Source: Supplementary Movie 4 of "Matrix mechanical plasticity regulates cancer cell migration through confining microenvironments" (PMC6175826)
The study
The authors embed human breast adenocarcinoma cells (MDA-MB-231) in 3D hydrogels of alginate and reconstituted basement membrane matrix. The gels have pores below 40 nm and similar stiffness but differ in mechanical plasticity, meaning how much deformation remains after a force is removed. The authors test what plasticity and proteases do in cell behaviour.

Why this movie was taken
It is an example from the high plasticity gel with 10 µM GM6001, a broad-spectrum protease inhibitor; a separate movie shows vehicle alone. Cells stably express RFP-LifeAct, which labels actin, and are stimulated with EGF. The view is a 3D reconstruction of a confocal stack spanning 40 µm. Left panel: actin signal alone (white). Right panel: the same field, actin (red) merged with bright field (grey). White lines are not explained in the caption; they are probably cell centroid tracks, and they appear already drawn in the first frame. One stack every 10 min; the printed clock runs from 0 to 15 h 10 min. Scale bar 10 µm.

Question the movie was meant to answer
How do the shape, actin signal and position of cells in this gel change over time when proteases are inhibited?

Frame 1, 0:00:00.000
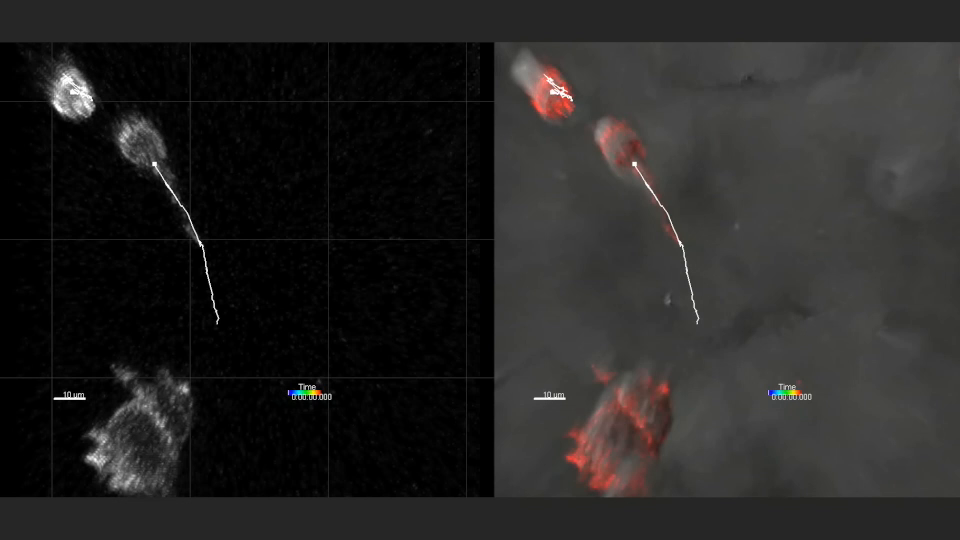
These breast cancer cells sit in a matrix whose pores, under 40 nm, are far too small for a cell body or nucleus to squeeze through, so to move, a cell must make its own opening. Elsewhere, invading cells often do this with matrix metalloproteases. Here GM6001 inhibits those enzymes, and mammalian cells have no enzyme that cuts alginate. The remaining option is force: actin polymerization pushes protrusions outward, actomyosin contraction pulls, and a highly plastic gel may keep the resulting deformation as an open path. EGF stimulates protrusion and motility. The movie probes whether that is enough.

At time zero the cells are already in different states. LifeAct outlines two compact cells about 15 µm across. The one nearer the center of the field has a thin actin-containing extension, nearly 30 µm long, so it has already penetrated the gel at a width much narrower than its body. Its neighbour is rounded, with no comparable extension. The large body below bears several short, actin-rich protrusions, and an internal actin seam suggests it may be two or more cells in contact. The pre-drawn track runs along the thin extension and beyond it, hinting at the later path, but no movement has yet been shown.

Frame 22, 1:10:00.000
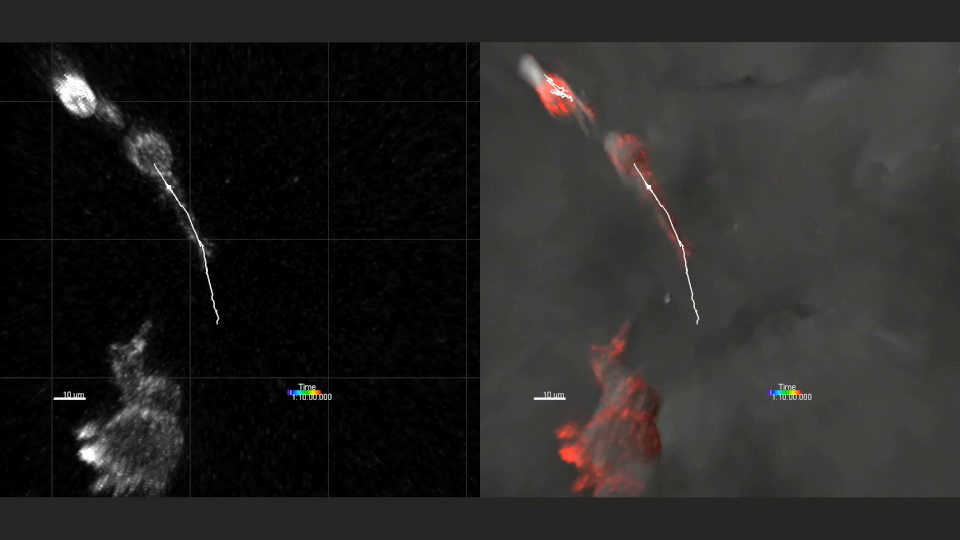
The central cell is advancing by lengthening the extension it had already pushed into the gel and moving its contents into it. The actin-rich extension thickens and becomes continuous while its tip gains about 9 µm. The rounded body follows by about 5 µm, but the tracked centroid moves nearly 9 µm, as expected if cell material is shifting forward into the extension. Actin pushing from within probably widens the channel; contraction at the rear may help, but neither force is measured here.

The upper neighbour, rounded until late in the interval, now sends out a thin process of about 10 µm toward the central cell's rear. It shows in bright field before clear LifeAct signal fills it. It may be following a path left in the gel, though no such path is resolved. Its body stays put.

The large body extends a branched protrusion by roughly 15 µm, while actin concentrates in blunt lobes on its opposite side. The sharper internal seam strengthens the two-cell reading. Protrusion thus continues with proteases inhibited.

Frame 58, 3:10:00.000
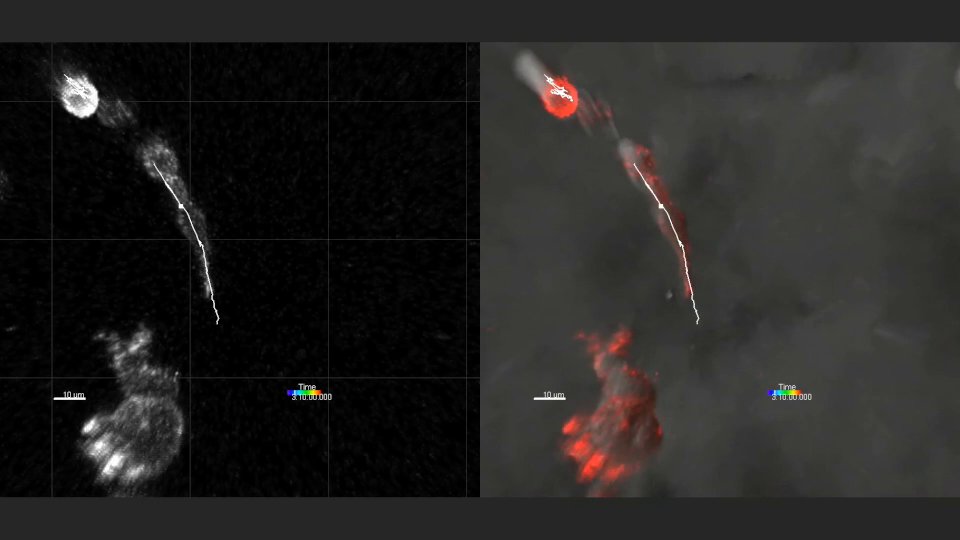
The central cell is invading in two steps: it lengthens its leading protrusion, then fills it. The tip pushes about 9 µm further into the gel, mostly during the first hour. Its shaft then swells to several micrometres wide while the rounded rear narrows and creeps forward only about 3 to 4 µm. The tracked centroid advances about 7 µm, so cell contents are shifting into the protrusion faster than the rear retracts. This fits actin-driven pushing that opens and widens a channel, with a plastic gel probably holding it open. The nucleus, likely the hardest part to fit through, is unlabelled, so its position is unknown.

The upper neighbour keeps a strong actin cortex, and its process reaches the central cell's rear, appearing to touch it at times between about 1:50 and 3:00. The tracked centroid steps back around 2:00, probably because the tracker joins the two there. The neighbour's body stays put: protruding alone does not carry a cell forward. The large group remodels its branched protrusion without lengthening it much, and actin concentrates in parallel blunt lobes opposite. With protrusions on opposing sides, it shows little net displacement, perhaps because their pulls partly cancel.

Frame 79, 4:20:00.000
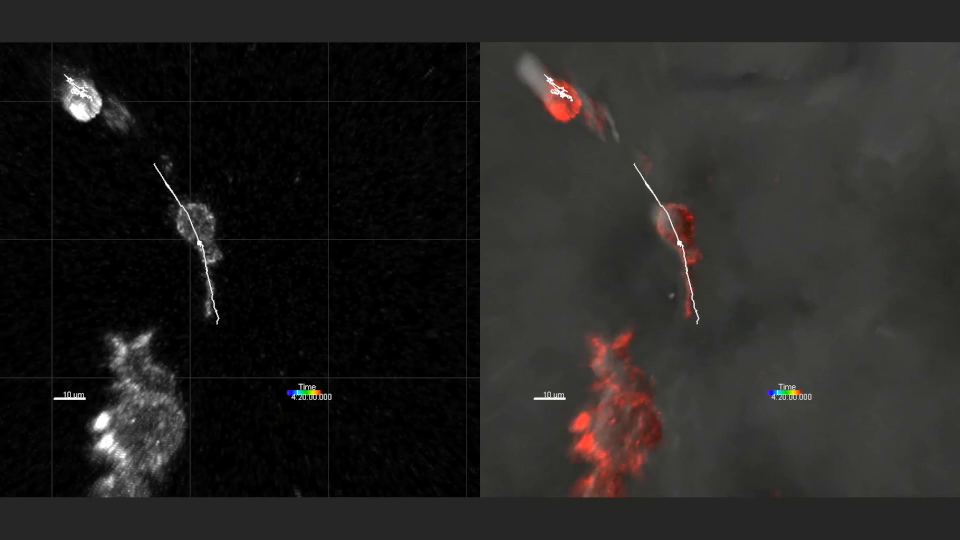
The central cell now completes a migration step: its whole body passes into the channel its protrusion opened. The shaft bulges ahead of the old rear, and between about 3:30 and 4:00 the rear collapses into the bulge, advancing nearly 20 µm in half an hour. LifeAct brightens in the narrowing rear as this happens, which fits contraction there, as in other cells whose rear actin and RhoA-ROCK signalling drive retraction in 3D matrix (PMC6863396), although bunching of the cortex would also brighten it. A faint actin remnant stays where the body was. The tip gains just 5 to 7 µm. A body about 12 µm wide, ringed by cortical actin, now sits where the narrower shaft ran, so the gel there has been pushed aside with proteases inhibited. Myosin is unlabelled, and the bulge may hold the nucleus, also unlabelled. A side lobe and the thin leading process persist, so the cell stays polarized.

The upper neighbour's process fluctuates, but its body again stays put. In the large group, one lateral lobe lengthens and then shortens, leaving compact actin-rich lobes. The streaked actin structure coming into view below it is a separate, rounded cell, as the paper's wider view of this field shows. The seam brightens around 3:50, then fades, suggesting a dynamic cell contact.

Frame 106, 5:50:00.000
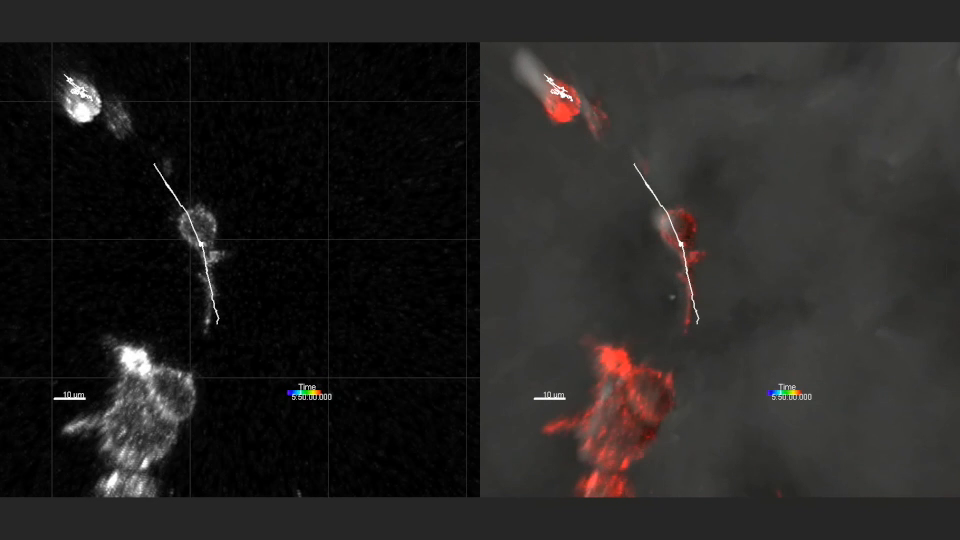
The central cell pauses after its migration step, so its movement is episodic. Its rounded body shifts only 1 to 2 µm in 90 minutes, while the leading process thins and its tip gains about 5 µm. Meanwhile the side lobe sharpens into a narrow lateral process by about 5:20. The cell is probably probing the gel again, and the channel ahead is likely still too narrow for the body. Behind it, the actin remnant stays fixed at the site the body left, so it is probably a piece of the old rear still held by the gel rather than a tail being reeled in.

In the large group, actin is redeployed repeatedly. The branched protrusion draws in to a dense actin-rich knob by 5:00, extends again by 5:20, branches on another side at 5:30, then compacts by 5:50. Such cycles suggest alternating polymerization and contraction, which could work the gel open. The bright lateral lobes disperse, and a thin process about 12 µm long grows from that side after 5:20. A rounded compartment about 12 µm across, ringed by cortical actin, becomes distinct beside the seam, further supporting a separate cell, though a bulge of one cell remains possible.

The upper neighbour stays put.

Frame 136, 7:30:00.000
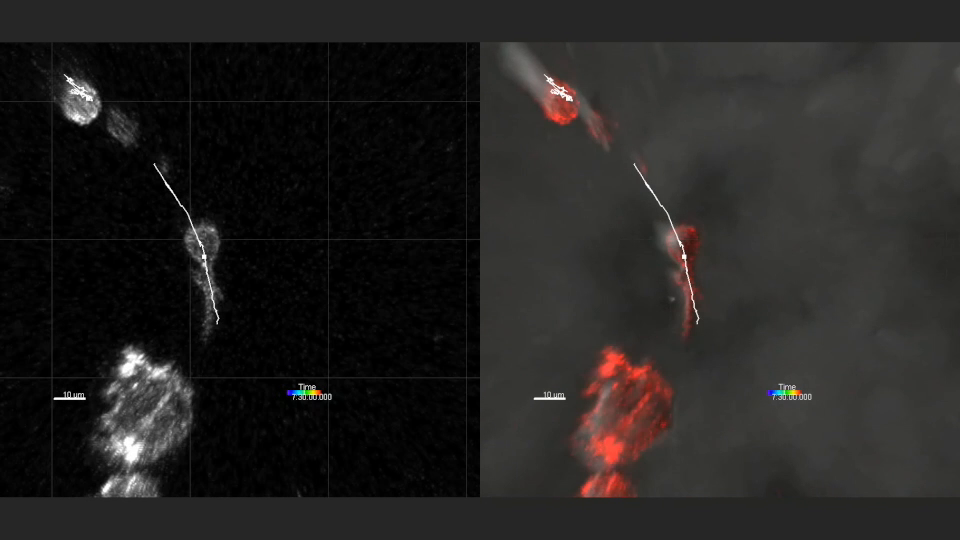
The central cell begins another advance by reinvesting in its leading process. It first withdraws the lateral process, which shortens after 6:20 and is gone by the end. The main shaft then thickens with actin while its tip gains about 3 µm. The body moves roughly 5 µm, mostly after 6:50, and tapers into the shaft like a teardrop. That shape suggests it is being drawn or pushed into an opening still narrower than itself. Unlike the sudden rear collapse near 4:00, this is a slow creep, probably limited by how fast the channel widens.

The large group keeps cycling actin at its upper protrusion, which extends thinly by 6:40 and is compact again by 7:30. Its thin lateral process retracts. After 6:50 the rounded compartment and its seam lose their outline, and oblique actin bands cross a rounder mass. Either a cell contact rearranged or two cells now overlap in projection; a resorbed bulge also fits, so the two-cell reading is less secure.

The upper neighbour's process lengthens slightly, without moving its body.

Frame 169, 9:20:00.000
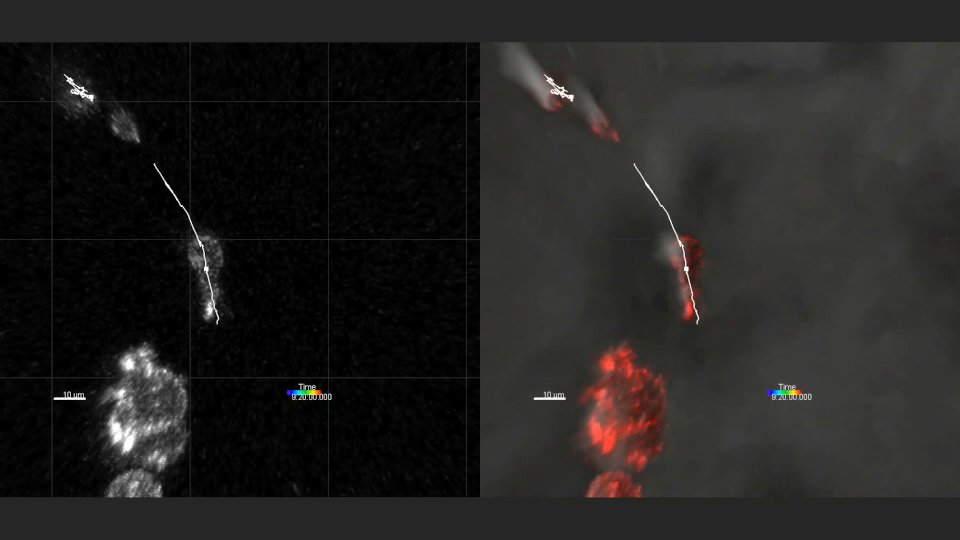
The central cell widens its leading process but gains no ground at the tip. Its rear creeps forward about 4 µm and its centroid shifts a similar distance, mostly before 8:20, while the shaft thickens until body and process almost merge. The front draws back about 5 µm, and actin concentrates at the blunted tip by 9:20. The cell is therefore shortening from both ends; contractility probably outweighs protrusion, or the gel ahead resists.

The actin remnant it left behind had stayed put since 4:00. It now moves about 9 µm back toward the upper neighbour's process by 8:10, slips forward at 8:20, returns, and is no longer separate by 8:50, when the process ends in a small bright tip. The neighbour is probably pulling on this piece and may take it up, as cells elsewhere take up material shed from retraction fibres (PMC9817827); uptake itself is not resolved. The neighbour's body loses most of its LifeAct by 9:20 while the large group stays bright, so it is more likely leaving the imaged depth than bleaching; cortical actin may also be disassembling.

In the large group, a sharp actin seam is clear by 8:10 and swings from oblique to nearly horizontal by 9:20, which restores the two-cell reading: partners probably shift around each other at a contact. The upper protrusion still extends and compacts.

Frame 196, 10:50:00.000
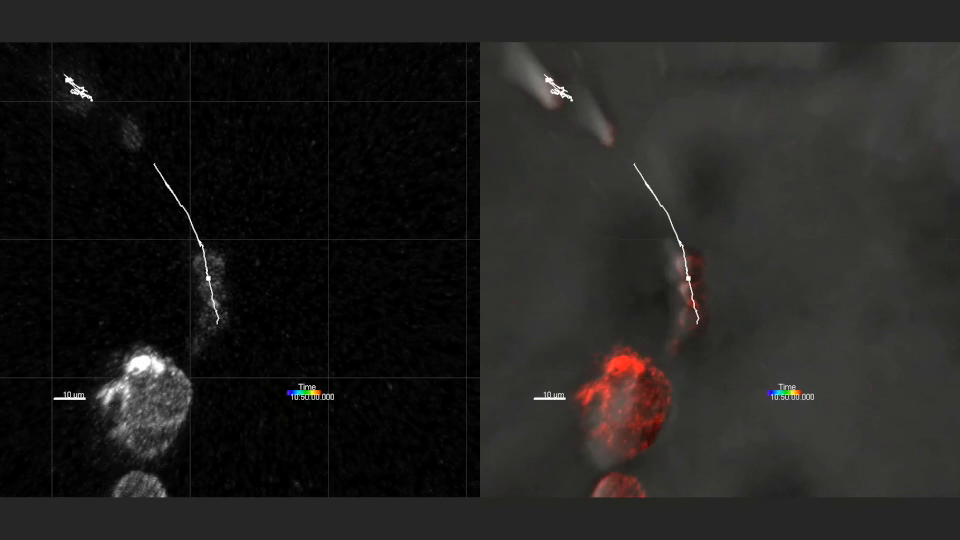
The central cell ends its contraction phase and starts a new front in a different direction. The actin-rich blunt tip disperses as a thin process grows from it, gaining about 7 to 8 µm by 9:50, then a few more slowly. It bends from the old axis toward the large group, perhaps because polymerization finds softer gel there; attraction to those cells is untested. The shaft behind widens and the rear and centroid each advance only about 3 µm, mostly near the end. So the stall at 9:20 was temporary: a thin probe again precedes the body, with proteases inhibited.

The large group pushes its upper protrusion out until about 10:10, then collapses it into a dense actin cap that persists to 10:50, longer than earlier cycles. Its seam sharpens, then fades. The cell below is now separated from it by a clear gap.

The upper neighbour stays put, and LifeAct now dims in its process too although bright field still shows it. The large group keeps its brightness, so drift out of the imaged depth fits better than bleaching of the whole field.

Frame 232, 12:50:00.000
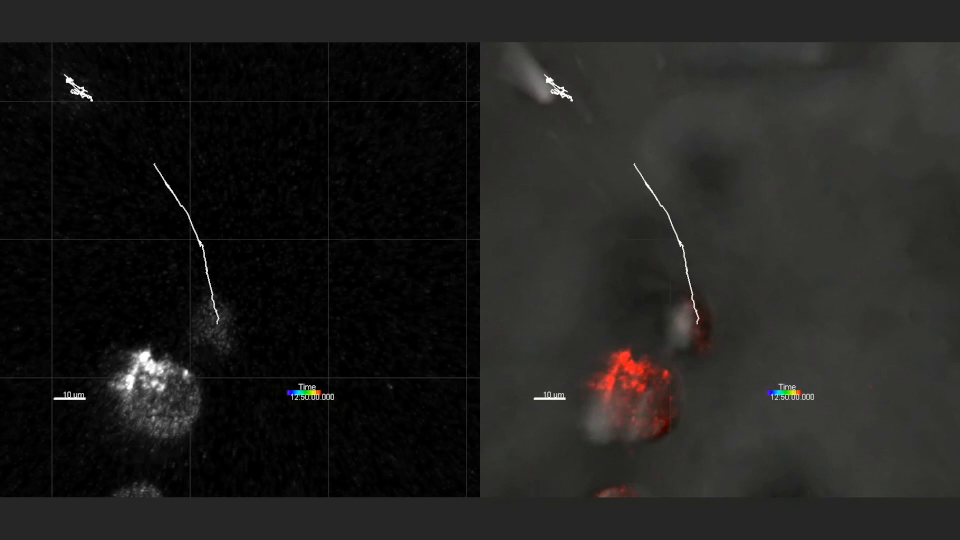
The central cell completes another step by pulling its rear up to a nearly stationary front. Its centroid moves about 12 µm, almost half of that by 11:10, then slows; the rear gains about 16 µm. The teardrop shortens into a rounded body near the base of its thin probe, which is no longer distinct by 12:50. So this probe did not become a used path, at least not yet. Rear contraction probably drove the fast phase, and resistance ahead may explain the slowing. LifeAct becomes dim and diffuse while bright field still shows the body. The cells fade one after another rather than together, and the bright-field background changes too, so drift out of the imaged depth is more likely than bleaching; loss of cortical actin cannot be excluded.

The upper neighbour's process draws back and disappears from both actin and bright field, while its body stays put: its probing never became migration.

The large group breaks its actin cap into patches, lateral arms and a branched network before gathering actin again at the top. It shortens by about 6 µm and rounds up with no seam, so the two-cell reading remains unsettled. Its body now extends in bright field beyond the LifeAct signal on one side, so part of its cortex may also lie outside the imaged depth.

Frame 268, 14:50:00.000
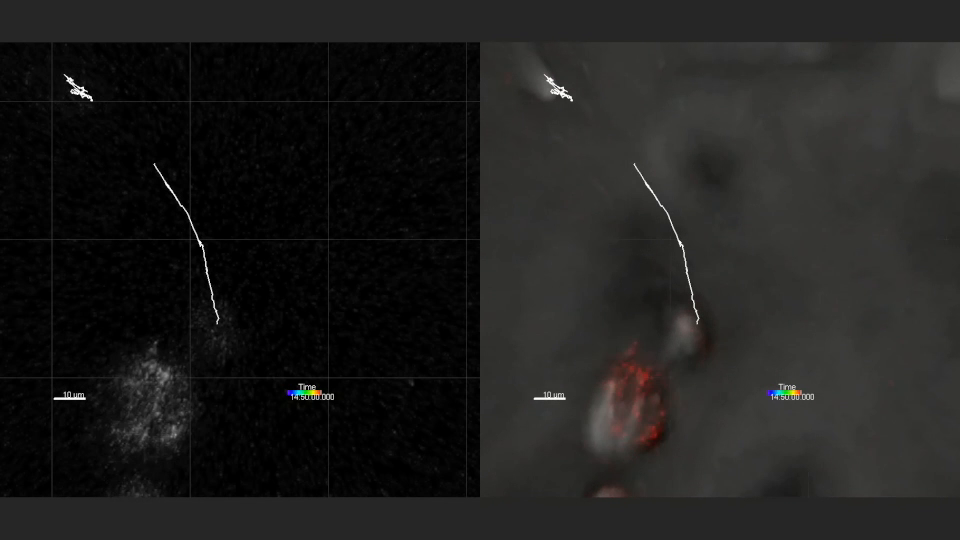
The central cell is now stalled: its tracked centroid shifts only about 3 µm in two hours, nearly all of it before 14:00, and no new leading process appears. Its previous step ended in a rest, perhaps because it no longer pushes strongly or because the gel ahead resists. LifeAct fades almost to background, and the tracker no longer marks the cell after 14:30, although bright field shows the body in place. The large group and the cell below it dim too, each on its own schedule, so drift out of the imaged depth remains the likeliest reason, with bleaching a possible addition. Missing fine protrusions cannot be ruled out.

The large group takes its actin cap apart. The cap is still dense at 13:10, narrows and extends inward at 13:30, and becomes a ring-like mesh by 13:50. A small patch then brightens near the opposite end at 14:10, and a short, thin protrusion tops the mass by 14:50. The group lengthens modestly but does not travel, so actin turnover without a sustained front again yields no migration.

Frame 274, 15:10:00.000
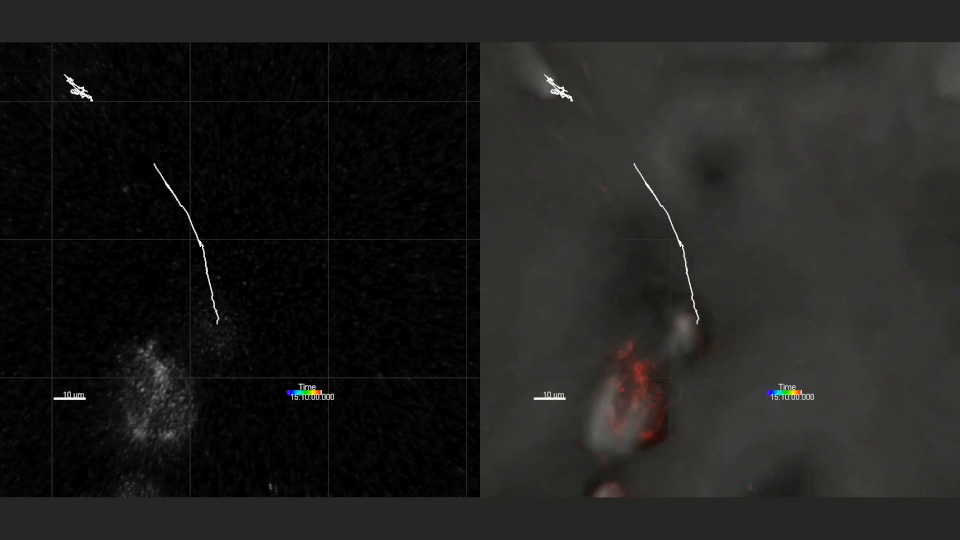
The central cell ends the movie at rest: its bright-field outline does not move measurably and no new leading process is visible, though its LifeAct signal is now too weak to show a fine one or to be tracked. Its track spans about 55 µm, covered in bouts separated by pauses and essentially complete by 14:10, whereas the upper neighbour's centroid wandered within about 12 µm.

The large group still rearranges actin by 15:00. Scattered patches resolve into an oblique band below the blunted upper protrusion and two foci at the opposite end, while signal thins along the side away from the central cell. This probably reflects local polymerization and contraction, again without travel. The 15:10 image matches 15:00 even in background noise, and the paper's wider view of this field is blank at that time, so it is almost certainly a repeat rather than evidence of stillness.

At least one cell therefore moved several body lengths with proteases inhibited, consistent with mechanical channel opening. The role of plasticity needs comparison with less plastic gels.

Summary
These breast cancer cells sit in gel with pores too small for a cell body, so a migrating cell must make its own opening. With proteases inhibited, actin-driven pushing and contraction, neither measured here, probably do this, and a plastic gel may hold the opening. At 0:00 the central cell already had a narrow extension. It lengthened this by nearly 20 µm and filled it until 3:10, then its rear collapsed forward by nearly 20 µm in half an hour (3:30 to 4:00) as LifeAct brightened there, placing the body where the thin shaft had been. It left an actin remnant that stayed put for nearly four hours. The cell paused until 5:50, crept as a teardrop from 6:50, shortened by 9:20, sent out a new probe by 9:50, and pulled up its rear after 10:50. It then stalled, having covered about 55 µm. The upper neighbour extended a process from about 1:10, which the remnant moved toward and joined (7:40 to 8:50), and later lost it, but its body stayed put. The large group cycled actin through protrusions and caps throughout without sustained travel.

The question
The movie answers partly. Position is clearest: one cell travels several body diameters in bouts (0:00, 4:20, 7:30, 12:50), while the upper neighbour and the large group gain little ground. Shape changes with it, from a body with a thin process to a teardrop to a rounded cell. Actin fills leading processes, rings bodies and gathers in changing patches and caps. Late actin levels are unreliable in all cells: they fade one after another, the upper neighbour by 9:20 and the large group only after 12:00, which suggests drift out of the imaged depth more than bleaching (12:50, 15:10). The movie shows that migration can occur with GM6001 present. It does not show how completely proteases were blocked, measure gel deformation, or test plasticity. One migrating cell gives no frequency, and it is not typical: in the paper's wider view of this experiment most tracks are much shorter.

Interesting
1. The central cell's actin remnant marks the vacated site until it moves about 9 µm to the upper neighbour's process (4:20, 9:20). The move is clear; that the neighbour pulled it or took it up is a guess. The process also points along the vacated space, and a leftover channel could guide follower cells, but confidence is low: no channel is resolved and the body never followed. Two-colour cells would test transfer; fluorescent matrix or beads would show whether a channel persists.

2. The central cell's body advances in a sudden rear collapse near 4:00 and in slow creeps later. The bouts are clear; their cause is not. Channel width around the nucleus may set the pace, with contraction supplying the force. A nuclear label with myosin and bead tracking, plus blebbistatin or ROCK inhibition, would test this.

3. The large group remodels actin vigorously yet hardly travels, so actin activity alone does not predict migration. That contrast is solid here, but opposing protrusions or a cell contact are guesses. Membrane and junction labels would count the cells; traction mapping or local Rac activation on one side would test whether their pulls cancel.

